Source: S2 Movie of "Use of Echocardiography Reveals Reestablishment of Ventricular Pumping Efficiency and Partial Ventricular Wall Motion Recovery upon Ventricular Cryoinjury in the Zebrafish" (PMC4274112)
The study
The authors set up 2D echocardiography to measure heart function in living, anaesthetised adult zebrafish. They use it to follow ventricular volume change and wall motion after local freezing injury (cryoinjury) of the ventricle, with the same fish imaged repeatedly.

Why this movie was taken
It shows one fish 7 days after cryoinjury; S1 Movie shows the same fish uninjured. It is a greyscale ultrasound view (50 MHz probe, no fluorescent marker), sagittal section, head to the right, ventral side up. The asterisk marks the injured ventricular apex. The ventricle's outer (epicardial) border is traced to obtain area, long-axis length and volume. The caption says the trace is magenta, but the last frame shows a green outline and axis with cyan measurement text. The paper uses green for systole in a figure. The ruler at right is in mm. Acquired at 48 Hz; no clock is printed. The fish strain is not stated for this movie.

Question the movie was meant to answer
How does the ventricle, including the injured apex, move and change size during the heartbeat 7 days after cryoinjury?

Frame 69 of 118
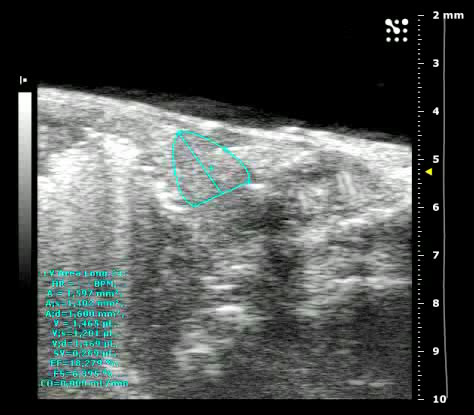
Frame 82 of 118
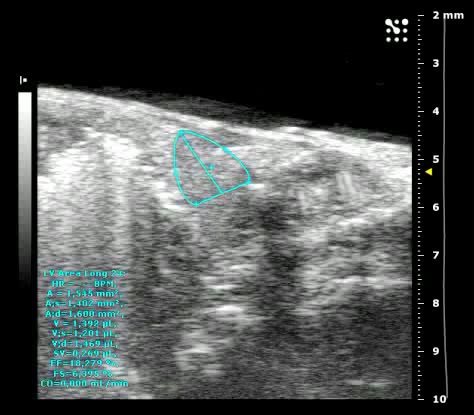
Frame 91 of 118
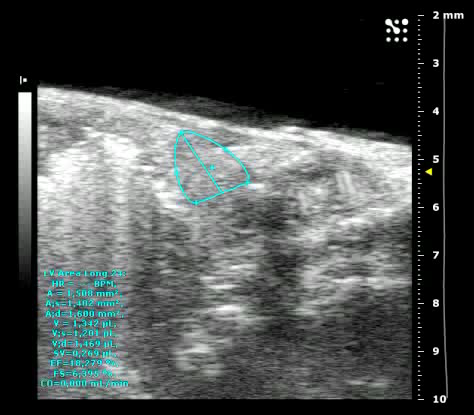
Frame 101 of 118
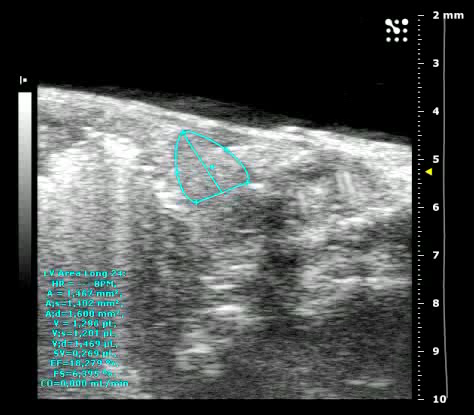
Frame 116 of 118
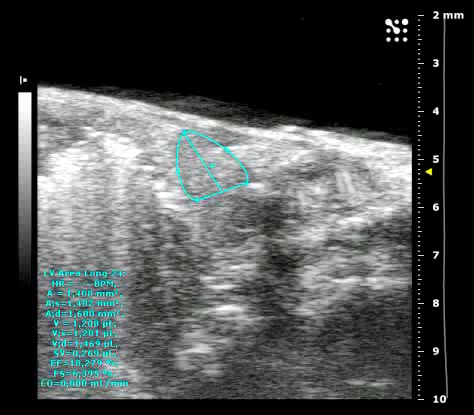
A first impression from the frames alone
The fall in ejection fraction comes more from a larger traced ventricle than from a smaller stroke. Seen: the printed diastolic volume is 1.469 µl, systolic 1.201 µl and stroke 0.269 µl. The uninjured values recorded in the notes are 0.822, 0.482 and 0.340 µl. Stroke volume is therefore only about 21% lower, while diastolic volume is about 79% higher. The present stroke with the old diastolic volume would give about 33%, not 18%. Inference: the ventricle may keep its output by dilating, or the epicardial trace may now enclose about 0.65 µl of extra non-ejecting material such as swollen wall, clot, scar or adherent tissue. These imply very different degrees of pump failure. A different section plane could also contribute.

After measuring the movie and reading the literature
Injured fish heart outline larger, stroke volume uncertain
In one zebrafish, one week after freezing injury the outlined ventricle is 79% larger by calculated volume, but most of the added outlined area changes little from frame to frame, and whether the lower pumping fraction comes mainly from size or from weaker ejection depends on the measure used.

What cannot be tested comes first: no repeat positioning, Doppler or tissue from this fish is available, and no other movie gives an independent pair of volumes (0 of 5 opened). Everything below concerns one fish, before and seven days after freezing injury.

The first reader's numbers are right. The filled volume rises from 0.822 to 1.469 ul, stroke volume falls from 0.340 to 0.269 ul, and ejection fraction from 41% to 18%. Both movies share one scale. In these volumes about 71% of the fall, on a log scale, lies in the larger filled ventricle.

That conclusion does not hold in the areas actually traced. Ejected area falls 41% and filled area rises 39%, so there the smaller ejection accounts for about 62%. The order reverses because the formula squares area. Stroke volume is also a small difference between large numbers: half a pixel of border error gives a stroke ratio from 0.28 to 1.47, while the filled-volume ratio stays between 1.56 and 2.05. The enlarged outline is robust to such error; preserved stroke is not. Heart rate is blank, so output is unknown.

What fills the larger outline? Moving blood and muscle make ultrasound speckle change between frames. Area with stable speckle rises from 0.48 to 0.99 mm2 at one frame's lag and from 0.07 to 0.47 at three, so most of the added area changes slowly. Changing speckle is displaced toward the base. Against this, stricter thresholds show less moving area after injury, the longer lag shows slightly more, and the injured apex is slow rather than motionless. A sham fish also shows a stable gap beneath the skin. The cause is untested: clot, scar, adhesion, akinetic muscle, slow blood or a different section would look alike. Another heart in the paper has an apical lesion at this time.

The source paper prints these volumes in its movies but plots relative shortening only, and warns that rotation can make volumes unrealistic. Fig. 5 was not opened; its caption describes histology and gene expression. The nearest paper, PMC4390243, reports stroke volume recovering by 14 days and ejection fraction by 30. PMC5278526 shows that epicardial tracing understates contraction and that derived volumes vary most.

What remains is a caution about epicardial volumes, plus a one-fish hint that most of the added outline area is slow-moving.

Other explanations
1) Different section plane, rotation or border placement as the main cause of enlargement, about 25%. For: background anatomy differs; width rises more than length; the paper says rotation can make volumes unrealistic; EDV/ESV had the greatest variability in PMC5278526. Against: random border error up to 1 px does not remove the enlargement; plane error was not testable.
2) True dilation of the pumping chamber with output kept, about 20%. For: larger outline; sarcomere lengthening at 3-14 dpi read as volume overload (PMC6199254); SV back to baseline by 14 dpi in PMC4390243; at lag 3 the moving area rises slightly. Against: most added area is stable; output unmeasured. An akinetic dilated apex with slow blood is not excluded.
3) Mainly weaker ejection with little true enlargement, about 10%. For: ejected area -41%.
4) Growth in the interval, under 5%; not measured.
5) Scale error: excluded by identical rulers. 6) Phase mismatch: unlikely, traces span about one emptying phase.

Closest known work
Nearest: PMC4390243 (opened): cryoinjured adults, sagittal EF, FS and SV; EF and FS recover by 30 dpi, SV is down at 1 dpi and converges to baseline by 14 dpi. Same: SV ahead of EF, which implies a larger diastolic outline (inference). Differs: other cohort; no still-against-moving split of the outline in the passages read; S2 Table not available. PMC5278526 (opened): epicardial tracing underestimates contraction, volumes vary most; other injury models. PMC6617397 (opened): same formula and epicardial trace; FVS only in passages read. PMC6199254 (opened): stiff infarct, sarcomere lengthening; no volumes seen. PMC3078894 (opened): early disc-shaped infarct, no echo. What is left as new: only a one-fish speckle map suggesting that most of the added outline area is slow-moving, and the reversal between area and volume decompositions.

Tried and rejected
Flow-tracked outline area: S1 spiked at overlay onset and its untraced cycle gave only about 7% area change against 29% traced; S2 tracking fitted the trace but distorted the basal border; not used as evidence for volume. Whole-field self-similarity gave slow cycles but no phase; kymographs used instead. Moving regions in S6/S7 and sham S3/S5: mapped but no outlines, planes and depths differ, and sham S5 also has a stable gap below the skin, which speaks against reading any apical gap as injury-specific. 'Stroke nearly preserved' rejected: half a pixel of border error spans 0.28-1.47. 'Moving area unchanged' narrowed: depends on threshold and lag.

